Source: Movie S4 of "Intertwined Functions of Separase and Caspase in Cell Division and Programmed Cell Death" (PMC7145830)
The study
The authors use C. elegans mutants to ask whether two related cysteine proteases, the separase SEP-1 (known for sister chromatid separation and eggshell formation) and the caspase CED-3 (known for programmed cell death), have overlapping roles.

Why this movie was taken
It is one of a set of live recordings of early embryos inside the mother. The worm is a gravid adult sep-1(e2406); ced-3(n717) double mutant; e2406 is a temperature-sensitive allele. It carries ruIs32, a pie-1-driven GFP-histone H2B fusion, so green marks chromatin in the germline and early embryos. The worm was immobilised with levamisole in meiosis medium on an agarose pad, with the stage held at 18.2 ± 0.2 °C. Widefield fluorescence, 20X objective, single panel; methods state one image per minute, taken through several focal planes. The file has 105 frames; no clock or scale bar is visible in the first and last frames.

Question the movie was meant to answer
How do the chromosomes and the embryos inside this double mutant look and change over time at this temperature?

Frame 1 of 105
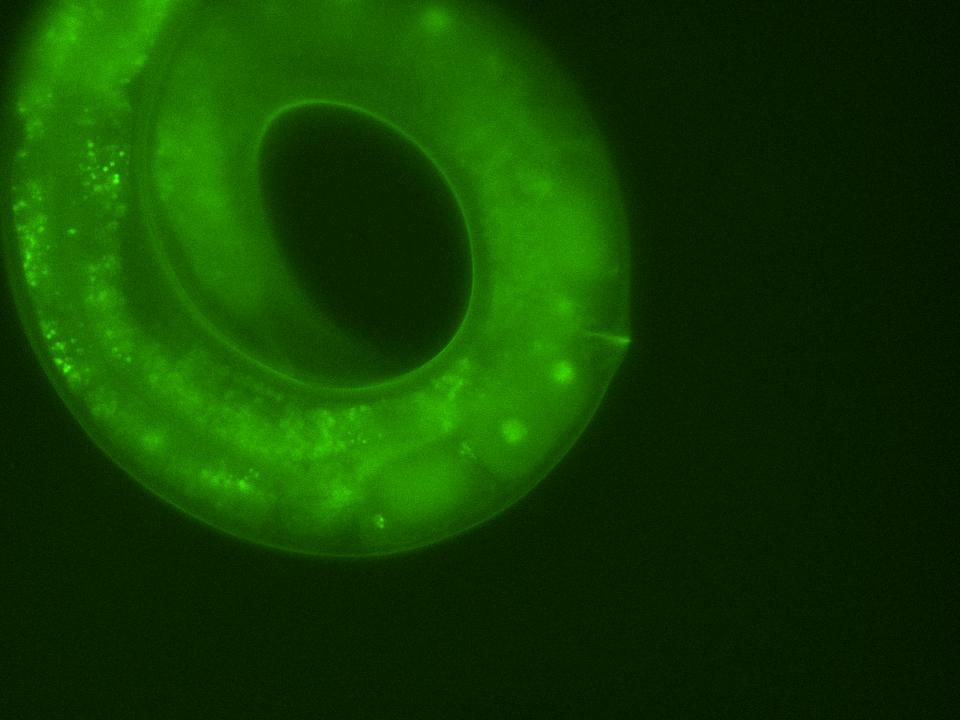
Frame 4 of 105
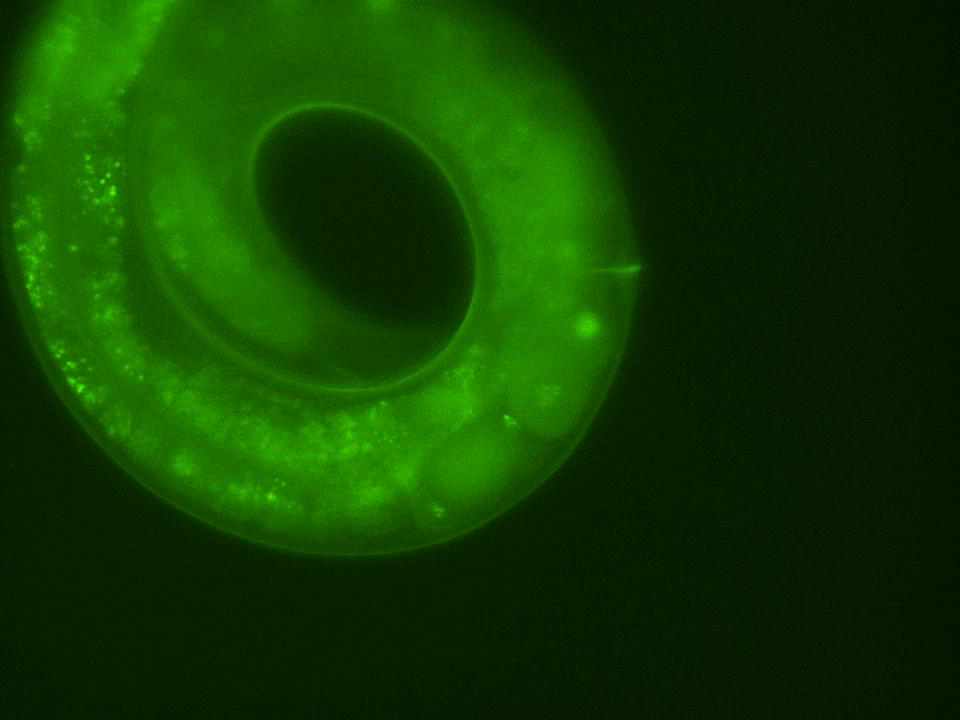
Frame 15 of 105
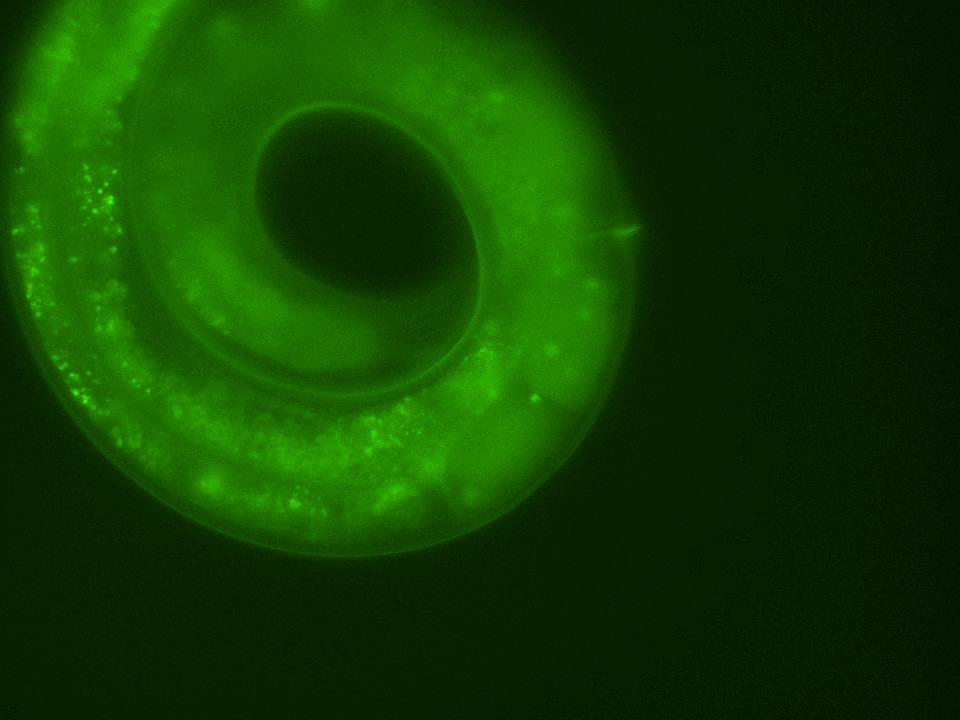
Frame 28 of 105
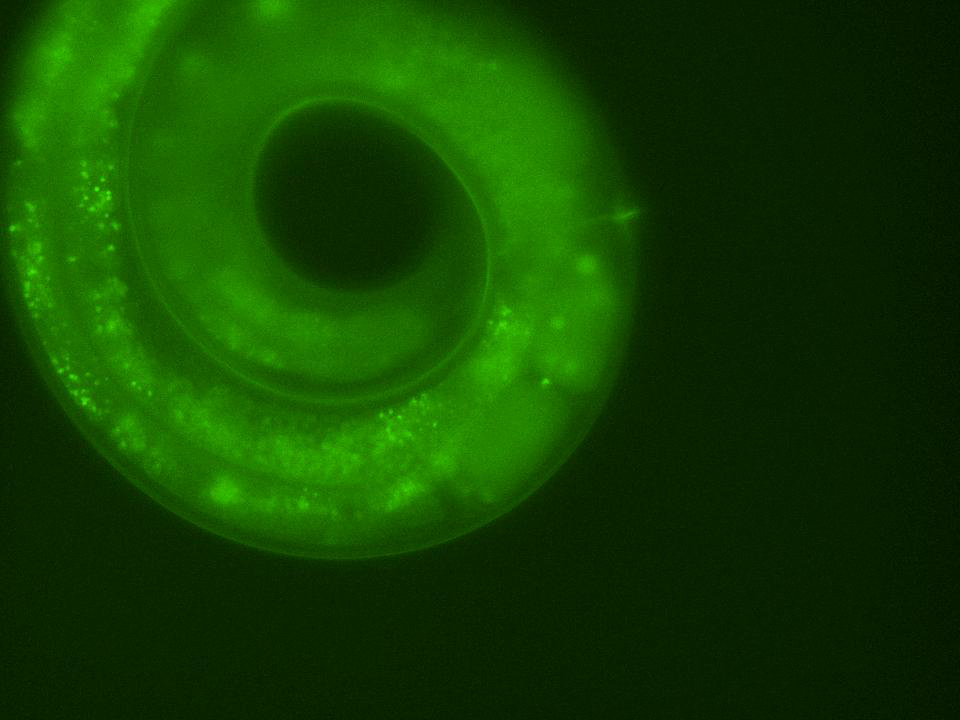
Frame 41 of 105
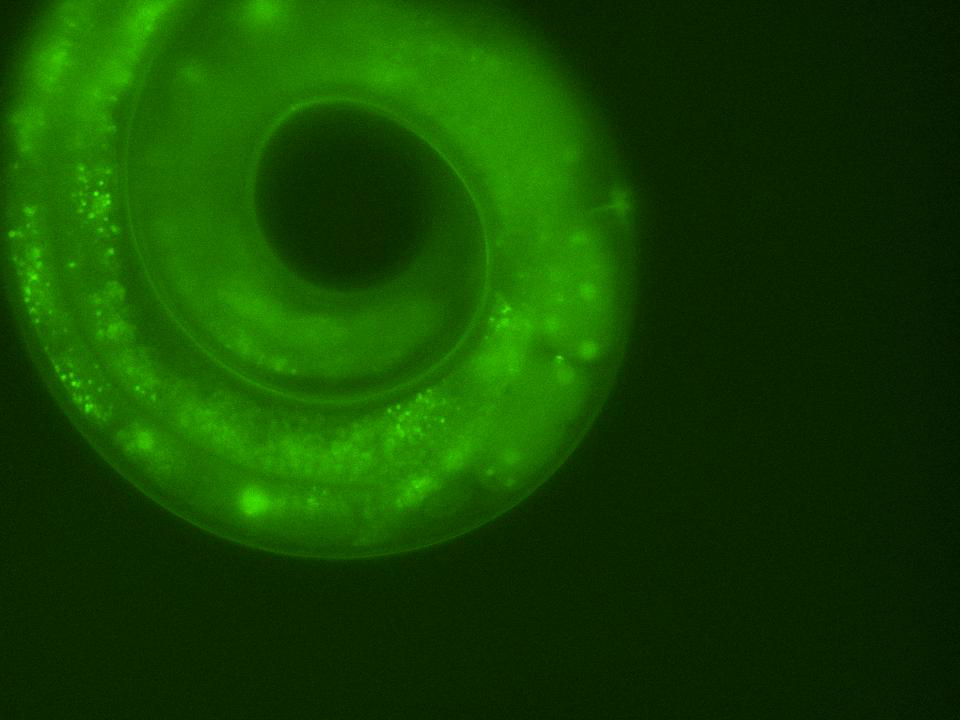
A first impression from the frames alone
Ovulation gaps of about 70 and at least 85 min, so the slow rhythm probably predates filming. Seen: AB parts its chromatin at frame 8 in the older embryo and frame 78 in the younger; P1 does so at 11 and 80. If both developed at similar speed, their fertilisations were about 70 min apart. The younger cell was already in the uterus at frame 1, so that gap lies wholly before filming. The next oocyte enters the probable spermatheca only at 78-80. Adding the 6-7 min spermathecal stay seen here, the second gap is at least about 85 min. Polar bodies or meiotic chromatin lie at the spermatheca-side end in all three cells, supporting one arm. Wild-type arms ovulate several times faster than this (established). Inference: mounting alone is unlikely to explain both gaps; low sperm number, age, temperature history or genotype could.

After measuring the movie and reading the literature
Slow egg release in one double-mutant worm
In one worm lacking normal function of two related proteases, one ovary arm released eggs about 70 and then at least 84 minutes apart, longer than any of the six gaps (27 to 52 minutes) seen in the two single-mutant worms of the same paper; the cause was not tested, and the poorly growing ovaries already reported for this strain are an ordinary explanation.

What could not be tested comes first: there is no wild-type movie, no second healthy double mutant, no sperm or germ-cell count, and no stated delay between mounting and filming. The slow ovulation is seen in one arm of one worm; its cause is inferred.

The first reader's timings hold. In the older embryo the anterior cell AB separates its chromatin at frame 7-8 and P1 at about 11; the younger embryo does so at 77-78 and about 80. The AB daughters divide at about 28 and 97. All three landmarks give an offset of 69-70 frames, so the first gap was about 70 min if the older embryo developed at the same speed before filming. No frames repeat, and cell cycles fit one frame per minute.

The younger embryo was already out of the spermatheca at frame 1. The next oocyte loses its nucleus at about 72, enters at 78-79 and leaves at 85-86. The second gap is therefore at least 84 min.

The other movies supply a comparison. The sep-1 worm has four gaps of 27-32 min and the ced-3 worm two, about 38 and 52 min. Both of the double mutant's gaps exceed all six, though the first is only 1.3 times the longest. Mounting need not slow a worm this much, although the ced-3 worm did slow on its slide. The double mutant at 19.5 C shows no ovulation in its visible arm for 121 frames, but its embryos are damaged and I do not count it.

One measurement goes against an inherent slow rhythm. An embryo beyond the vulva, probably in the other arm, cleaves only about 3 min after the younger embryo. Both arms seem to have ovulated together just before filming, by chance or by a shared trigger such as handling. "Before filming" also need not mean "before mounting".

The likeliest cause, at about 40%, is low oocyte supply. The paper reports 72.9% sterility with underproliferated germlines in this strain, and lower embryo production is reported in ced-3 mutants (PMC8654231). Few late oocyte nuclei are visible, though blur may hide some. Early adulthood or individual condition is the main rival, then mounting.

The source gives no ovulation interval in the text searched, and Figs 3-4 plot none. What is left as new is small: two long gaps in one fertile double mutant. Counting ovulations in many single and double mutants at one temperature would decide it.

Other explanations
1. Individual state (early adulthood, feeding, 15 C history, health): about 28%. For: worms were picked at mid-L4 and kept overnight at 15 C; few embryos in the uterus. Against: S1 and S2 are described with the same history but are full of embryos.
2. Mounting, levamisole or handling: about 17%. For: S1 gaps lengthen from about 38 to 52 min on the slide; both arms of S4 ovulate nearly together just before filming; the delay from mounting to frame 1 is not stated, so before filming is not the same as before mounting. Against: S2 keeps 27-32 min for 2 h; gap 1 was over before frame 1.
3. Low sperm: about 7%. For: known to slow oocyte maturation (established knowledge). Against: oocytes are not visibly stacked. Sperm were not imaged.
4. Temperature alone: about 2%. Embryo cycles differ about 1.2 times, ovulation 1.3 to about 3 times.
5. An intermediate embryo laid or hidden, or the older embryo from the other arm: about 6%. Against: the two embryos abut and share orientation, and an intermediate would have had to pass the older one to be laid. It could remove gap 1 but not gap 2, which is mostly filmed. Time spent at 15 C would lengthen gap 1, not shorten it.

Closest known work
Nearest, PMC8654231 (opened at passages): an overall reduction in embryo production rate in ced-3 mutants, and cited smaller broods in ced-3 and ced-4. Same: slower egg output with ced-3 loss. Differs: no sep-1, embryos counted, ovulations not timed.
PMC7145830 (source, opened): same strain; sterility and germline underproliferation; no ovulation interval.
PMC5148669 (opened at passages): formin mutants produce eggs more slowly and ovulation is filmed in anaesthetised worms; different genes and cause.
PMC5919728 (not opened; abstract): sep-1(e2406) suppressor screen.
Left as new: two long ovulation gaps in one fertile sep-1; ced-3 worm, measured from its embryos' ages. No more than 4 literature searches were made.

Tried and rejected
Repeated or dropped frames: none. Wrong clock: cell-cycle lengths fit about 1 frame/min. Unequal speed of the two embryos while filmed: rejected by three equal offsets; before filming it cannot be tested. Generally failing preparation: embryo cycles stay near 20 frames throughout. Timing meiosis I in the younger embryo to sharpen gap 2: chromatin two-lobed at 4-6 but too blurred, so only the bound is used. A second ovulation of the other arm: out of focus, not measurable. Could not be run: wild-type rate, germ-cell count, sperm count, mounting time. No automatic tracking was done.

